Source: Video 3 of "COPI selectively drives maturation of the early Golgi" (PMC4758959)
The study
The authors use the anchor-away method in budding yeast (Saccharomyces cerevisiae) to inactivate COPI rapidly, and test what COPI does in secretion and Golgi dynamics. Rapamycin makes an FRB-tagged COPI subunit (Sec21-FRBx2) bind an FKBP-tagged mitochondrial outer membrane protein (OM45-FKBPx4). The yeast Golgi is not stacked; its compartments are scattered in the cytoplasm.

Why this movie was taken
To follow Golgi markers over time in living cells without working COPI. The cells had 1 µg/mL rapamycin for 10 min before filming. Green is GFP-Vrg4, an early Golgi marker; red is Sec7-DsRed, a late Golgi marker; overlap looks yellow. Blue is scattered light, showing cell outlines. Mitochondria are not labelled. Single panel; each frame is an average projection of a deconvolved, bleach-corrected confocal Z-stack, one every 2 s for 15 min at room temperature. Printed clock is min:sec. No scale bar is visible in the frames seen.

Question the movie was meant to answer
How do the early and late Golgi markers behave over time, in individual structures and relative to each other, when COPI is inactivated?

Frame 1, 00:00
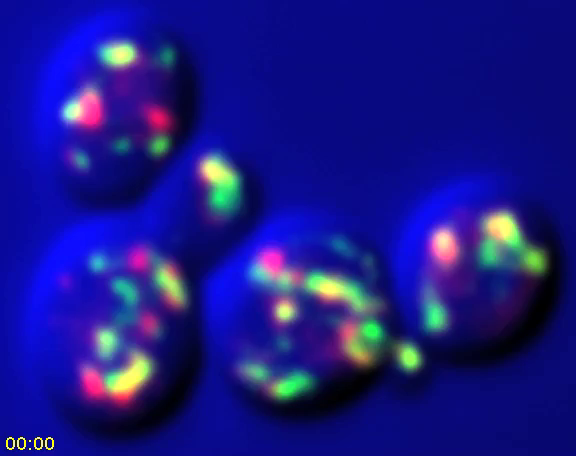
Each budding yeast cell contains many separate Golgi cisternae, so a cisterna's identity can be followed in isolation. GFP-Vrg4, the transporter that brings GDP-mannose into the lumen, marks early cisternae. Sec7-DsRed, the exchange factor that activates Arf1, marks late ones. In normal yeast, other work shows that a cisterna matures: it loses Vrg4 and gains Sec7 over a minute or so, with only brief overlap, then sheds Sec7 as carriers leave. COPI vesicles are thought to return early residents such as Vrg4 to younger cisternae. Here rapamycin has had 10 min to tether Sec21, and with it COPI, to mitochondria, testing which steps still run without that recycling.

The Golgi already looks abnormal. Many structures carry both markers, including large or elongated ones in the mother cells and a compact one in what is probably a small bud. Within some, Vrg4 and Sec7 occupy adjoining zones, suggesting joined or clustered compartments with mixed identity, although the projection can superimpose separate cisternae. Sorting is not wholly lost, since some structures show almost only Vrg4 and others mainly Sec7. One frame cannot tell whether double-labelled structures are stalled or passing through a transition; the key test is whether either marker comes and goes within them.

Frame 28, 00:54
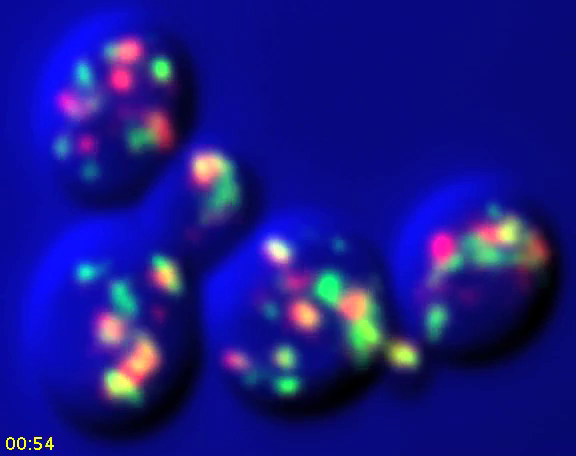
Golgi maturation has not simply frozen: Sec7 is still being recruited to, and apparently lost from, individual structures on a timescale of tens of seconds. In the upper-left cell, the large double-labelled structure near the cortex shifts from Vrg4-rich to mostly Sec7, with a Sec7-rich part separating from it. In the central cell, a compact Vrg4-rich structure becomes Sec7-rich yet keeps visible Vrg4, although it touches a Sec7-positive neighbour on the way, so some of that gain could be contact or overlap. A bright Sec7 structure near the top of the lower-left cell fades within about 20 s.

Vrg4 behaves less uniformly. Along the central cell's elongated structure, it gathers into a round body that stays bright beside Sec7-rich membrane. This suggests the markers can still segregate within or between attached compartments, probably without COPI recycling. Persistent overlap elsewhere fits incomplete Vrg4 removal, but less than a minute cannot establish a full cycle.

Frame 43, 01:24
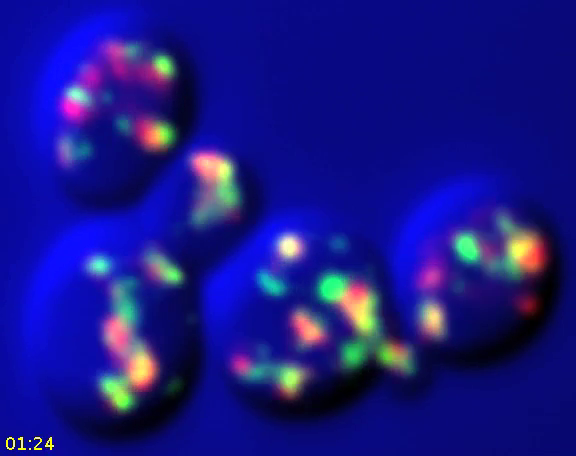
Individual cisternae still begin the early-to-late transition, but Vrg4 does not leave cleanly as Sec7 arrives. The clearest case is in the right-hand cell. A structure near the side facing the small bud starts almost purely Vrg4, gains Sec7 over about 20-30 s, and is clearly double-labelled by 01:24. Its Vrg4 persists, as expected if retrieval is impaired, though half a minute could also capture only a normal overlap phase. In the same cell, a Sec7-rich structure spreads, dims and from about 01:06 stretches down to this one, so some of the Sec7 may come by contact rather than fresh recruitment.

Segregation also continues: the central cell's round Vrg4 body stays nearly free of Sec7 despite adjoining Sec7-rich membrane, and a Vrg4-rich part becomes distinct at the other end of the elongated structure. The bud's structure remains double-labelled.

In the upper-left cell, the structure that had shifted to mostly Sec7 stays Sec7-rich, so that change lasts. The bright Vrg4 now beside Sec7 at the left cortex belongs to a separate Vrg4-rich body, and another at the top right begins to show Sec7 at its edge.

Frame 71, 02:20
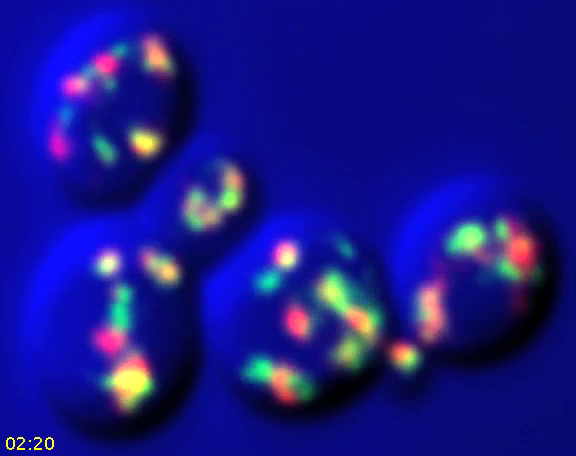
Vrg4-rich compartments are still acquiring Sec7, including one that had looked stably segregated. The central cell's round Vrg4 body stays nearly Sec7-free until about 01:52, then becomes double-labelled within 10-20 s; its earlier separation therefore probably reflected an earlier maturation stage, not a permanent domain. Its Sec7-positive neighbour is reorganizing alongside, so contact or fusion could contribute. In the upper-left cell, the Vrg4-rich structure near the top of the cortex also shifts toward Sec7, more gradually.

Vrg4 removal looks uneven. The central cell's fairly isolated middle structure becomes more Sec7-dominated, suggesting that some Vrg4 can leave without normal COPI recycling, but the compact structure near the top keeps both markers throughout. This persistence favours slow or incomplete Vrg4 clearance over a brief overlap.

In the lower-left cell, Vrg4-rich and double-labelled bodies gather into one large mixed structure, while the Golgi in the likely bud opens into an arc with patchy zones. Fusion and clustering remain indistinguishable.

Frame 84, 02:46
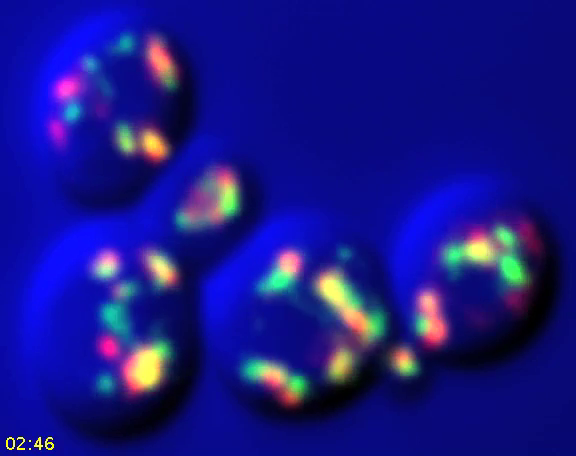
At least one cisterna now completes its late phase without normal COPI recycling. In the central cell, the isolated middle structure loses its remaining visible Vrg4 by about 02:28, holds almost pure Sec7 for a few seconds, then dims and is gone by 02:46. Because the projection spans the cell's depth, drifting out of focus is an unlikely explanation. Probably the membrane is consumed as clathrin-coated and other secretory carriers leave, or breaks into faint pieces as Sec7 falls off. The right-hand cell's Sec7-rich structure also breaks into dim, scattered patches, and a Sec7 spot along the upper-left cell's cortex fades.

The early-to-late switch continues too: part of the right-hand cell's Vrg4-rich body gains Sec7 by about 02:42. Vrg4 clearance remains uneven, since the lower-left cell's large body stays strongly double-labelled. The central cell's compact structure near the top becomes more Sec7-dominated beside a Vrg4-rich neighbour, so its overlap may be slow to resolve rather than permanent.

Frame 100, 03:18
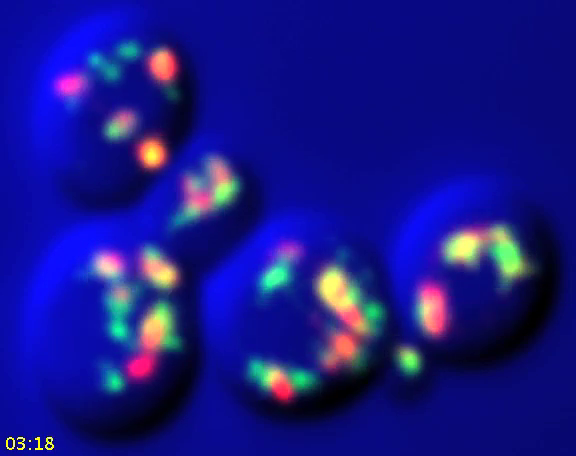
Mixed cisternae are resolving, and at least part of that happens by separation of Vrg4-rich from Sec7-rich membrane. In the lower-left cell, the large double-labelled body splits within about 10 s: a Vrg4-containing part moves away, leaving a round Sec7-rich body that is almost free of Vrg4 by 03:02 and smaller by 03:18. This favours clustered or loosely joined compartments over one permanently mixed cisterna, though fission of a fused one would look similar. The small bud's structure likewise sheds a Sec7 part that fades by 03:08, leaving mainly Vrg4, so overlap need not end by maturation in place.

The central cell's compact structure near the top, long double-labelled, loses its remaining Vrg4 by about 03:08, then its Sec7 shrinks and dims, so its overlap was slow to clear rather than permanent. Its Vrg4-rich neighbour stays early. Meanwhile, Sec7 rises in the central cell's lower Vrg4-containing body and in the right-hand cell's Vrg4-rich cluster, although contact with Sec7-positive membrane may contribute in both.

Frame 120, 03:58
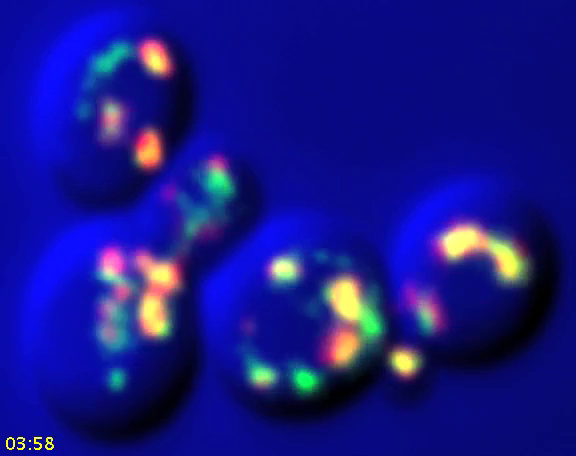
Sec7 arrival can now be tied to a single cisterna, with contact largely excluded. The central cell's Vrg4-rich structure near the top sheds its fading Sec7 neighbour by about 03:32 and stands alone. It then gains Sec7 from about 03:38 and is double-labelled by 03:58. The small bud's Golgi, stripped of most of its Sec7 near 03:00-03:15, regains it by about 03:50. Its Vrg4 signal hardly changes through this loss and return, so Sec7 can come and go on membrane that keeps its early marker. Both cases fit local Sec7 recruitment, a step that evidently does not need normal COPI function.

Late-stage loss also continues: the lower-left cell's round Sec7-rich body is gone by about 03:32, and the upper-left cell's left cortical Sec7 spot by 03:52. At the central cell's lower edge, Sec7 membrane disappears, leaving two Vrg4-rich bodies, so the rise noted there probably reflected an adjoining late compartment. In the right-hand cell, the double-labelled body nearest the small bud has lost about half its Sec7.

Vrg4 clearance lags elsewhere: the right-hand cell's cluster becomes strongly double-labelled along a joined arc, and the central cell's largest body keeps both markers.

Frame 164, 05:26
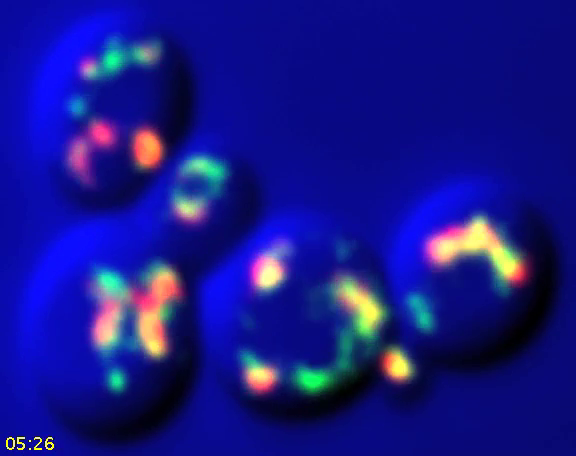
Sec7 now comes and goes on membrane that keeps Vrg4. The right-hand cell's body nearest the small bud, double-labelled since before 02:00, loses all visible Sec7 by about 04:10 and is still purely Vrg4 at 05:26. Its Vrg4 drops to roughly half as Sec7 leaves, then holds. In the likely bud, Sec7 fades from the whole Golgi by 04:28 with Vrg4 steady, then returns at one end of the Vrg4-marked arc by 05:26. Normal maturation would run the other way, with Vrg4 leaving first and Sec7 last.

Elsewhere the overlap is simply prolonged. The central cell's top structure, which began gaining Sec7 alone at about 03:38, still carries strong Vrg4 over 100 s later, with Sec7 starting to concentrate at one side. The cell's lower-left Vrg4 body gains Sec7 from about 04:28, while its bottom neighbour stays early, so entry into the late phase is local, not cell-wide.

The usual order still occurs too: the central cell's lower-right body loses Vrg4, then Sec7, and is gone by about 04:42. The upper-left cell's left mixed structure resolves into Sec7-rich bodies, whereas its lower-right structure and the right-hand cell's arc stay double-labelled.

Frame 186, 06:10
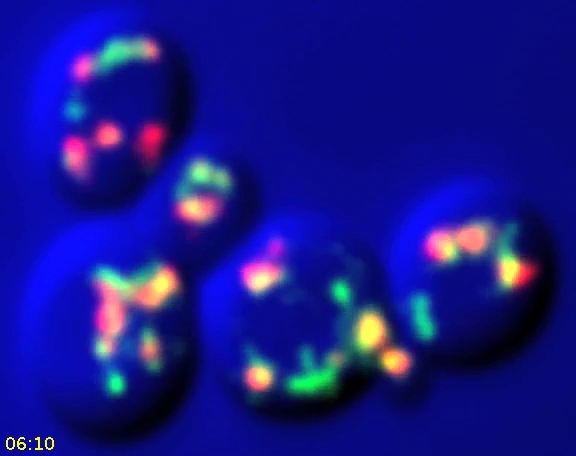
Golgi cisternae still lose Vrg4 without normal COPI recycling, but at very different speeds. In the upper-left cell, the lower-right structure, earlier grouped with those slow to resolve, loses its Vrg4 by about 06:02, leaving a Sec7-rich body that is dimmer by 06:10. By contrast, the central cell's top structure keeps both markers more than 150 s after Sec7 began arriving. Its Vrg4 sits toward the cell interior and Sec7 toward the cortex, so the membrane is sorting into zones without yet clearing Vrg4.

Separation also contributes. The central cell's elongated right-side structure releases a nearly pure Vrg4 piece by 05:40, while the rest condenses into a double-labelled body. The right-hand cell's arc breaks apart, with Vrg4 and Sec7 side by side in its outer part. Whether fused membrane is dividing or clustered cisternae are parting remains unclear.

Sec7 recruitment stays local: it builds up at one end of the likely bud's Golgi, while the other end and the central cell's bottom body remain early.

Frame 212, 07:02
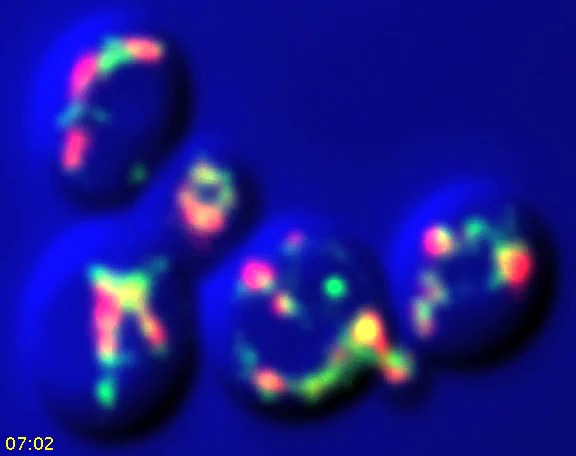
The central cell's top structure now loses part of its Vrg4. Its Vrg4 zone persists to 06:54, nearly 200 s after Sec7 began arriving and at least 4 min after this body was first Vrg4-rich; in untreated cells a cisterna carries Vrg4 for about 94 s on average (PMC12458367). By 07:02 the zone has shrunk to a small cap, leaving a Sec7-rich body with faint Vrg4 membrane beside it. This may be late retrieval or Vrg4 membrane parting from Sec7 membrane. A small double-labelled body arriving from the cell interior could also have exchanged Vrg4.

Sec7 loss can be fast. The upper-left cell's lower-right Sec7 body disperses by 06:28, leaving a faint Vrg4 spot nearby. In the lower-left cell, a double-labelled body pulls away from the mixed structure, becomes Sec7-rich and vanishes within about 30 s.

Sec7 also returns: the right-hand cell's body nearest the small bud, purely Vrg4 since about 04:10, gains Sec7 patches from about 06:36 as its Vrg4 rises, completing one loss-and-return cycle without losing the early marker. The central cell's detached Vrg4 piece remains early. In the likely bud, Sec7 stays at one end of a Vrg4-marked ring, so zones can coexist without rapid mixing.

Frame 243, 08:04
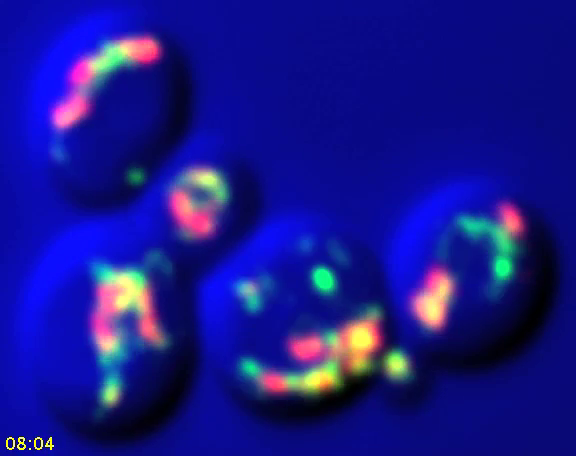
Vrg4 now outlasts Sec7 in several places. In the central cell, the long-overlapping top structure shrinks to pure Sec7 that is gone by about 07:26, but Vrg4 membrane stays at the same site as a loose patch carrying roughly half of the earlier Vrg4 signal. The small bud's Golgi loses most of its Sec7 between about 07:00 and 07:36 and is regaining it by 08:04, its second such cycle, while its Vrg4 stays nearly level. It touches the mother's Golgi for part of this time, so exchange through the neck could contribute.

Physical parting is clearest in the right-hand cell. Its outer body, with Vrg4 and Sec7 side by side, splits; the Sec7 part shrinks away by 07:54 and is gone by 08:04, leaving nearly pure Vrg4, while a separate Sec7 body forms just above it. In the same cell, a double-labelled body becomes mostly Sec7 by 07:32, then disperses within about 20 s, while the body nearest the small bud gains strong Sec7 yet keeps Vrg4.

The central cell's lower arc gains Sec7, but its detached Vrg4 piece has stayed early for over 140 s, so entry into the late phase remains local and variable. In the upper-left cell, a weakly Vrg4-marked patch becomes Sec7-rich as the Sec7 body below it fades.

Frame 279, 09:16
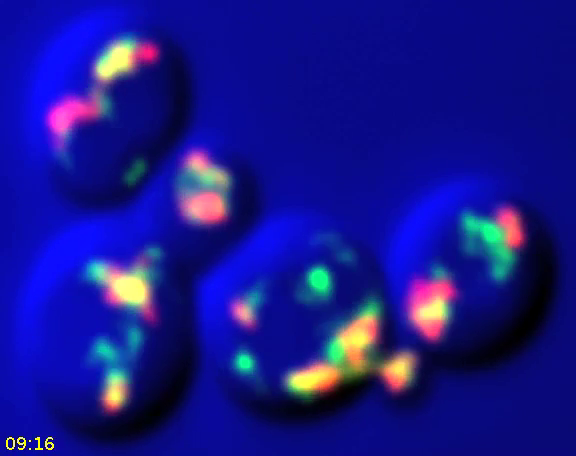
Membrane that has just lost Sec7 recruits it again. In the central cell, the Vrg4 patch left when the top structure's Sec7 disappeared gathers into a compact body and regains Sec7 lastingly from about 08:38, after brief flashes from 08:06. A Vrg4-rich part stays beside it and total Vrg4 does not fall, so this is best read as a second round of Sec7 on retained early membrane, although a new cisterna joining the patch is possible. The two large bodies near the small bud remain strongly double-labelled.

Sec7 also leaves: the central cell's inner Sec7 body shrinks and is gone by 09:04, and Sec7 beside its lower-left Vrg4 body fades by about 08:32, leaving that body early. New Sec7 arrives in the small bud, the lower-left cell's bottom body and the upper-left cell's upper Vrg4 zone.

In the upper-left cell, the isolated faint Vrg4 spot at lower right shows Sec7 that switches on and off between frames 2 s apart. That is too fast for maturation and probably reflects a tiny structure near the detection limit.

The central cell's detached Vrg4 piece has now stayed early for over 200 s, and the right-hand cell's outer Vrg4 membrane stays unmixed beside persistent Sec7, so adjacency alone does not trigger conversion.

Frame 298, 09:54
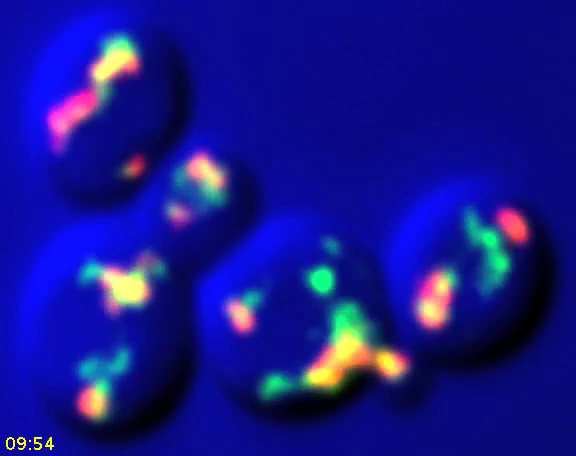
Clustering without full mixing now dominates the central cell. Its two large double-labelled bodies draw together into one branched structure reaching toward the bud neck. The small bud's Golgi touches it through Sec7-rich membrane at 09:36 and again at 09:48, but looks nearly separate in between, so contact is likelier than stable fusion. The lower-left Vrg4 body joins the other end by about 09:42 yet stays early. Sec7 fades from the upper branch by 09:48, leaving Vrg4-rich membrane, as expected if late membrane exits while uncleared Vrg4 remains.

In the upper-left cell, the faint Vrg4 spot's flickering Sec7 becomes mostly steady from about 09:34, while its Vrg4 stays at a similar level. Sec7 has been added without early marker being lost, though the spot is so small that its balance is hard to judge. The likely bud loses most Sec7 at one end of its Golgi within about 30 s but keeps it at the other, so late exit is local too. The central cell's detached Vrg4 piece has stayed early for over 250 s.

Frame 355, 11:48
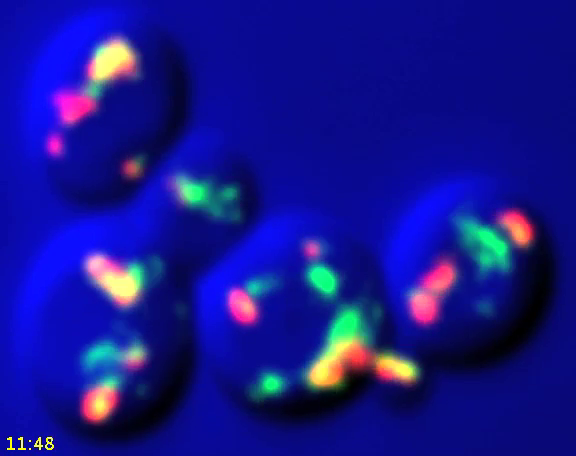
Vrg4 falls only slowly, and only in some structures. In the right-hand cell, the body nearest the small bud has carried both markers since about 06:36; its Vrg4 holds until about 10:20, then drops by about half by 11:48, leaving two adjoining Sec7-rich bodies that still contain some Vrg4. Sec7 itself can also linger: the Sec7-rich body at this cell's outer cortex has now lasted over 4 min.

The central cell's detached Vrg4 piece has stayed early for over 360 s and has grown, its Vrg4 signal rising by more than half since 06:40. Membrane is probably still being supplied while nothing removes Vrg4. The cell's tiny upper Vrg4 spot begins to show Sec7 at 11:06, at first on and off between frames, but its faint Vrg4 does not clearly fall, so it gives no evidence of faster clearance in small cisternae.

In the upper-left cell, the small lower-right spot keeps Sec7 apart from dropouts lasting a frame or so. The likely bud sheds nearly all its Sec7 by 11:48, its second loss, and again keeps its Vrg4.

The central cell's branched structure keeps Vrg4 and Sec7 zones apart, despite prolonged apparent contact with the small bud's Golgi that thins at times, consistent with joining without full mixing.

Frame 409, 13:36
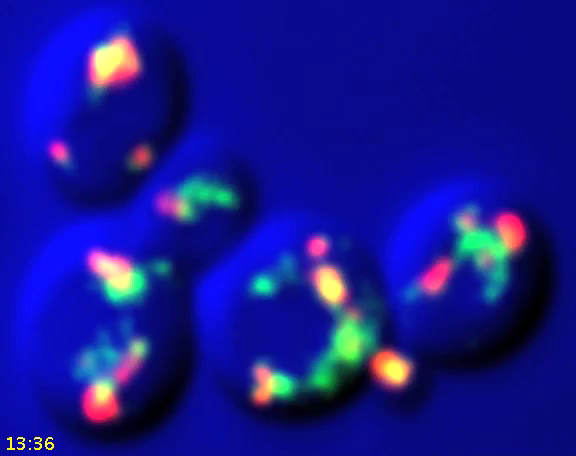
The central cell's long-lived early piece finally recruits Sec7: after more than 360 s, the detached Vrg4 body gains Sec7 from about 11:50, is strongly double-labelled by 12:24, and keeps both markers at 13:36. Its long wait was therefore a delay in late entry, not a permanent block. Its Vrg4 does not decline at all during more than 100 s of rising Sec7, as expected if COPI retrieval is missing.

Elsewhere Sec7 leaves and Vrg4 stays. The branched structure's Sec7-rich lower part disappears between 12:06 and 12:24, leaving Vrg4-rich membrane that begins gaining faint Sec7 by about 13:00. The central cell's left body loses its Sec7 between about 12:54 and 13:16, its second such loss, and again leaves a Vrg4 patch beside it. The upper-left cell's large Sec7 body also vanishes within about 20 s, and one of the right-hand cell's paired late bodies is gone by 12:42. Sec7 loss is not always quick, however, since the right-hand cell's outer Sec7 body persists.

The upper-left cell's lower-right spot loses Sec7 only for a frame or so at a time, too briefly to count as true cycles. The small bud's Golgi is distinct again by 13:36, supporting contact over stable fusion.

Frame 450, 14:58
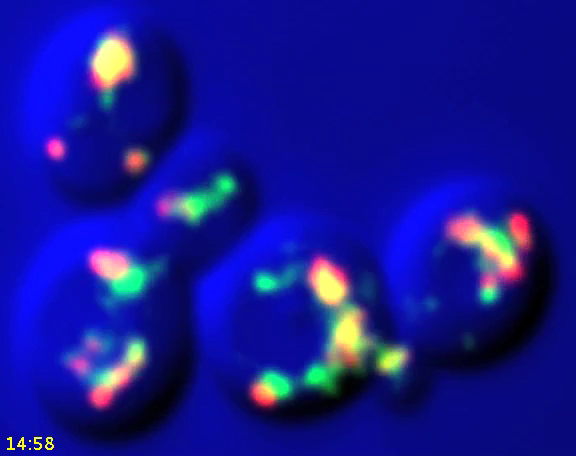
Early membrane in two cells now enters the late phase, so Sec7 recruitment still works about 25 min after rapamycin was added. In the central cell, the large Vrg4-rich body of the branched structure, which showed only faint Sec7 earlier, gains it steadily from about 14:04 and is strongly double-labelled by 14:58. This is membrane that kept its Vrg4 when its Sec7-rich neighbour vanished after 12:06. The right-hand cell's Vrg4 arc acquires more Sec7 patches over the same period, though adjoining late membrane may contribute.

Sec7 also still leaves: the right-hand cell's inner Sec7 body disperses between 13:50 and 14:16, with faint Vrg4 membrane nearby. The small bud's Golgi loses much of its Sec7 for a third time while keeping most of its Vrg4, perhaps by shedding its late part; it repeatedly touches the mother's Golgi, so exchange is possible.

Vrg4 hardly clears. The central cell's late-maturing piece keeps an undiminished Vrg4 signal more than 150 s after becoming double-labelled, and the upper-left cell's large body stays mixed and now holds most of that cell's Vrg4. That cell's lower-right spot nearly vanishes in the single frame at 14:16 and is back 2 s later, which is a dropout of a tiny signal, not a new cisterna.

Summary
Each yeast cell carries many separate Golgi cisternae. In untreated cells each normally loses early Vrg4 as it gains Sec7, then sheds Sec7; Vrg4 stays about 94 s on average (PMC12458367). After 10 min of rapamycin, many structures already carried both markers (00:00), and mixed structures persisted to 14:58. Sec7 stayed dynamic while Vrg4 mostly remained. The right-hand cell's body nearest the small bud lost all visible Sec7 by 04:10, stayed purely Vrg4 for over 140 s, and regained Sec7 from about 06:36. The likely bud's Golgi lost Sec7 by 04:28, regained it by 05:26 and lost nearly all of it again by 11:48, with Vrg4 nearly level throughout. The central cell's top-left membrane gained Sec7 twice (from 03:38 and 08:38) and lost it twice (by 07:26 and 13:16), with Vrg4 left behind each time. Sec7 often faded within 20-30 s, but could also last for minutes, as at the right-hand cell's outer cortex. Some bodies did become nearly pure Sec7 and vanish, mostly early, as at 02:28 and 03:02.

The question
Without working COPI, the early marker largely stays put while the late marker repeatedly comes and goes, so the two are uncoupled and long-lived hybrid structures form. The cleanest evidence is the likely bud, the right-hand cell's inner body, and the small bud (Sec7 low near 03:00-03:15, 07:36 and 14:50, with smaller changes in Vrg4). The central cell's detached piece makes the same point: Sec7 rose from about 11:50 and Vrg4 had not fallen 3 min later. This fits other work in which COPI recycles early residents such as Vrg4, whereas late residents recycle through the clathrin adaptors AP-1 and Ent5 (PMC12458367). Retention is not absolute: Vrg4 fell by half in the right-hand inner body between about 10:20 and 11:48, and whether it is retrieved slowly or parts with separate membrane is unresolved, because structures touch and overlap in projection. COPI inactivation itself is not visible here. In an untreated cell from the same study, two tracked cisternae kept GFP-Vrg4 for about 70 and 100 s.

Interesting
Vrg4 and Sec7 often occupy adjoining zones without mixing, as in the right-hand cell at 06:10 and 09:16. Hybrid membrane may hold distinct domains, or separate cisternae may cluster. Zoning is fairly certain, continuity is not; photobleaching one zone, or correlative electron tomography, would test it.

In the upper-left cell, Golgi membrane gathers into one dominant body: its share of the cell's Vrg4 rises from about 30% in the first 2 min to nearly 90% by the end. The other cells do not clearly lose bodies, so this may not be general. Without COPI vesicles leaving, fusion may outpace membrane removal; counts and volumes against rapamycin-treated cells lacking the FRB tag, in a rapamycin-resistant background, would test it.

The wait for Sec7 varies greatly within one cytoplasm: the central cell's detached Vrg4 piece waited over 360 s, growing meanwhile, while neighbours gained Sec7. A local trigger, perhaps upstream Arf1, Rab GTPases or phosphoinositide, may set the timing. The delay is clear, the cause a guess; imaging Ypt1, Ypt32 or a PI4P sensor with Sec7 would test it.

